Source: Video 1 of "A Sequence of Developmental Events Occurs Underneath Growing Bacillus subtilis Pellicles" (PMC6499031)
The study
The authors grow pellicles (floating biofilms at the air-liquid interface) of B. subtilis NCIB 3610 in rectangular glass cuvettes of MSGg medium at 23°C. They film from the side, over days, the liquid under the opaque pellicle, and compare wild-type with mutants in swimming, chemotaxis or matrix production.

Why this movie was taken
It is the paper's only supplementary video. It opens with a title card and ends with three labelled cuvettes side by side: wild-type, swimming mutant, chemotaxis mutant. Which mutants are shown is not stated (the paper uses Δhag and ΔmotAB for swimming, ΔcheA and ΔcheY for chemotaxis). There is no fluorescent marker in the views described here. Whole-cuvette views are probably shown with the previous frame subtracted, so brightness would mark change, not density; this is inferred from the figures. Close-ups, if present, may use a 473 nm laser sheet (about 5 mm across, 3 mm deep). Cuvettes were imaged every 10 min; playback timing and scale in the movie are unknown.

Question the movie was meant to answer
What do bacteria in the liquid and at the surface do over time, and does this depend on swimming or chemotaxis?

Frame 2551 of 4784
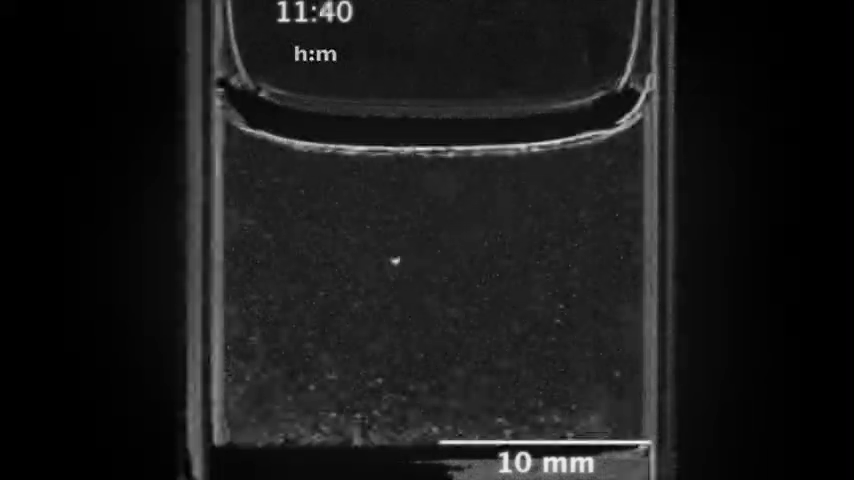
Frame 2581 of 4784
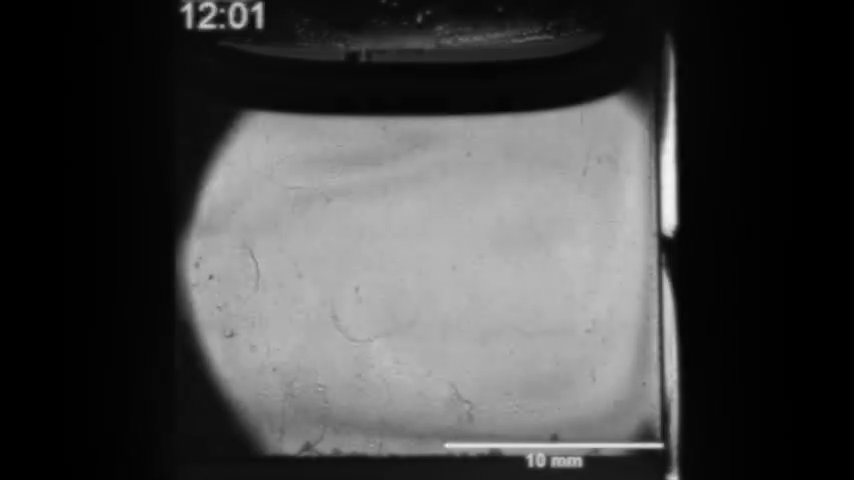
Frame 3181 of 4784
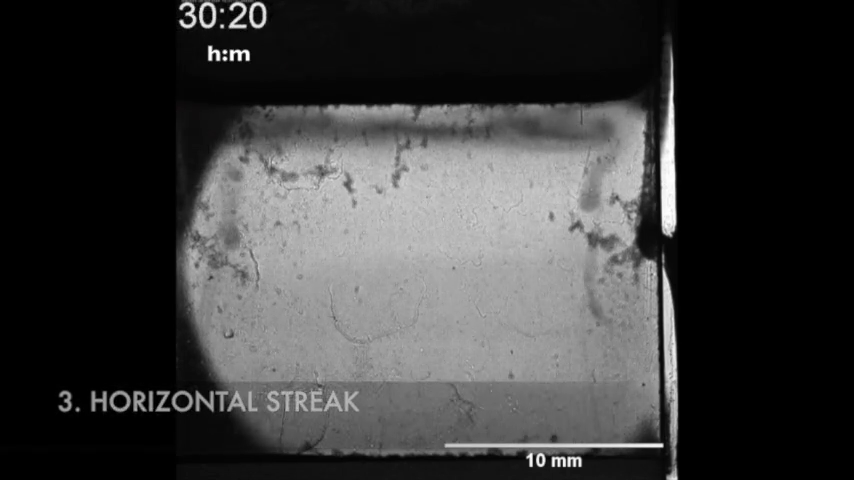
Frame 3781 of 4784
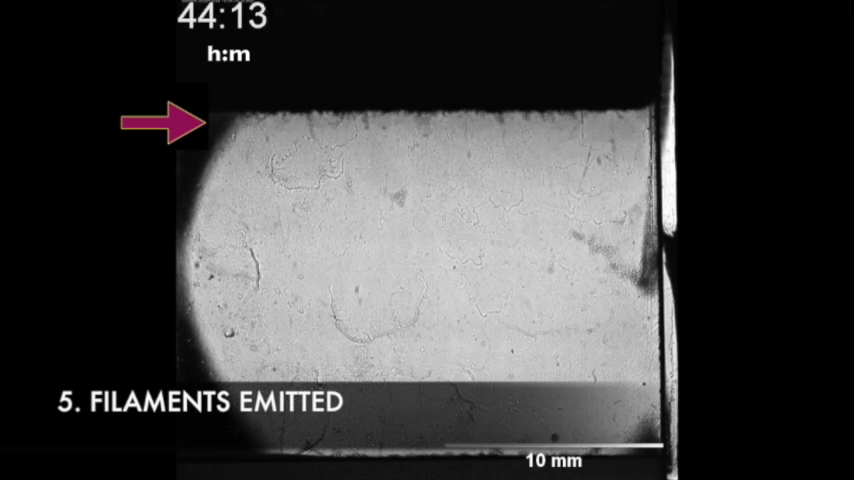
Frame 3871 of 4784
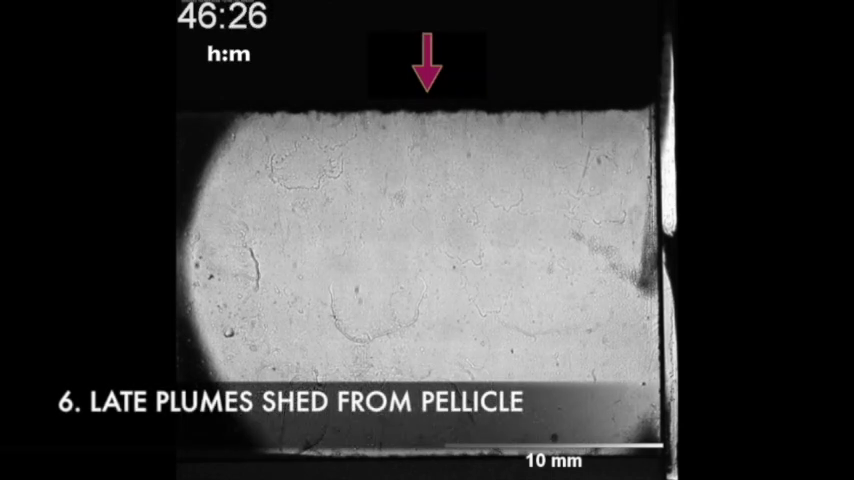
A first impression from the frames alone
Cell-dense band sits about 1 mm below the pellicle, with paler liquid between them. Frames: from about 26:36 the dark band lies roughly 1 mm under the surface line, and around 29:24 a paler strip separates it from the pellicle over much of its length. Established knowledge: B. subtilis swims up oxygen gradients, so a simple aerotactic layer should press against the air surface, and a respiring pellicle should make oxygen still lower beneath it. Inference: a detached band suggests a second influence. Swimmers may prefer an intermediate oxygen level, may balance oxygen from above against a nutrient from below, may be repelled by a pellicle product, or the top millimetre may be emptied by recruitment into the film. A dense layer starting to sink, or meniscus optics, could also give the gap.

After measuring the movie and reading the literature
Swimming bacteria gather below, not against, their pellicle
In one filmed culture, a dense horizontal layer of bacteria hung about 1.4 mm below the floating film for about two hours, with a cell-poor strip about 0.8 mm thick between them, before the strip filled and the layer fell away as plumes.

The cause of this gap is untested: the movie has no oxygen, flow or reporter data in the window, and there is one cuvette and no second movie.

What is seen is clear. The first reader saw a dark band about 1 mm under a Bacillus subtilis pellicle with paler liquid between. In this back-lit view darkness means cells. The detached band is present in 11 of 11 sampled frames from 26:36 to about 28:30, in 15-16 of 16 column bins each time. Its densest line lies 1.45 to 1.24 mm below the surface line and its upper edge 0.76-0.90 mm down. Apparent optical density is about 0.05 in the strip, 0.23-0.40 in the band and 0.05-0.08 just below, against 0.11-0.125 beforehand; the strip's absolute value depends on an assumed blank. Exposure is steady, frames are distinct, and the surface line is flat and nearly fixed, so glare or meniscus optics are unlikely.

Once formed, the layer creeps up about 0.3 mm in three hours. Below it a clearing front descends to 6.5 mm by 29:17. Most of the loss lies below the band, not in the strip, but gains and losses balance only roughly, 0.5 to 3.9 across thirds of the width. That cells swam up from below is therefore an inference. From about 28:30 protrusions fill the strip, and by 32:40 plumes fall.

Why stop short? Oxygen-seeking brings cells up, but published microfluidic work finds B. subtilis always climbing oxygen gradients, which leaves the strip unexplained. My oxygen estimate, 0.9-6 mm, is too loose to decide. Inherited roll flow is a serious rival: offset streaks occur at 15:45 and 18:40. Yet these are only 3 of 31 stage-2 frames at a weak threshold and 0 of 31 at the strict one, against 8 and 5 of 10 just before the band. The band also formed deeper than most of those late streaks, which fits neither story neatly. Low-oxygen preference, stratification or a pellicle product also remain possible.

The source paper partly has this: a 1 mm streak that 'rises until it reaches the pellicle', wavy, then plumes, absent from swimming and chemotaxis mutants, shown in Fig 2B and S5. Left as new is the measured strip and its duration, in one cuvette. Bands held off a meniscus are known in Azospirillum.

Verdict: a real detail of a reported stage, with the second influence reasonable but unidentified. An oxygen microsensor plus particle tracking through the top 3 mm would separate flow from taxis.

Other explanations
1. Offset inherited from roll flow (about 30%, may combine with the above). For: streaks with paler liquid above them at 15:45 and 18:40, about 1.1-1.5 mm down, before the pellicle climbs; 8 of 10 frames just before the band at the weak threshold; Fig S2 shows a stage-2 streak set well below the surface in another cuvette. Against: only 3 of 31 stage-2 frames at the weak threshold and 0 of 31 at the strict one; the band is several times higher in contrast and changes slowly; the paper says streaks stop.
2. Matrix, a pellicle product or a density-stratified top layer holds swimmers off (about 15%). For: a dense layer stays over cleared liquid for 2 h with little overturning. Against: none of these is visible or measured, and the strip fills within hours as the pellicle matures.
3. Strip cells recruited into the film (about 5% as main cause; may contribute). The strip does lose cells, but this does not explain why arriving cells stop at 1.4 mm.
4. A dense layer starting to sink (about 5%). For: band first appears deeper than the earlier streaks. Against: it then rises slowly for 3 h; plumes come later and locally.
5. Meniscus optics (under 3%). Surface line flat and nearly fixed while strip and band change; band material forms plumes. No dye control exists.

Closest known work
Nearest: PMC6499031 (source, opened): the same event, a streak that rises to the pellicle. Left as new: the measured cell-poor strip (about 0.8 mm, about 2 h, 1 cuvette) and its slow filling.
PMC5516866 (opened, passages): B. subtilis aerotaxis in microfluidic gradients, always toward highest oxygen; discusses an earlier 200 uM optimum claim. Same organism; no pellicle. Argues against a simple optimum.
PMC6525433 (opened, passages): Azospirillum band held off a meniscus by oxygen preference and consumption. Similar geometry; different species, capillary, minutes.
PMC7912878 (opened, passages): B. thuringiensis planktonic cells join the pellicle and OD falls to near zero. Same clearing; no band or gap in the passages read.
PMC5884953 (opened, passages): B. subtilis vortices before the pellicle, side view; no stalled band in the passages read.
PMC12806025 (opened, passages): B. subtilis bioconvection plumes in 0.5 mm chambers; no pellicle or gap.
PMC548973 was tried and not available. Hillesdon 1995 and Holscher 2015 did not come up in the open collection and were not checked; either could hold a closer match.

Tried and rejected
Exposure rescaling: fixed bright strip stable. Held frames: found at 2833-2921, none in the window. Meniscus shape: flat where the gap is clear. Sinking: band centre rises after forming.
Withdrawn after checking: my earlier claim that losses and gains match within 10-15%. It held for one column range but loss/gain runs from 0.5 to 3.9 across thirds of the width and from 0.94 to 2.5 over time at full width. Also narrowed: 'streaks already run offset in stage 2' is 3 of 31 frames.
My first clearing-front tracker locked onto the caption edge and was dropped. My linear clock extrapolation failed before 26 h because playback speed changes, so stage-2 times are the burned-in ones. Fig 5a can neither show nor exclude the gap at its resolution.

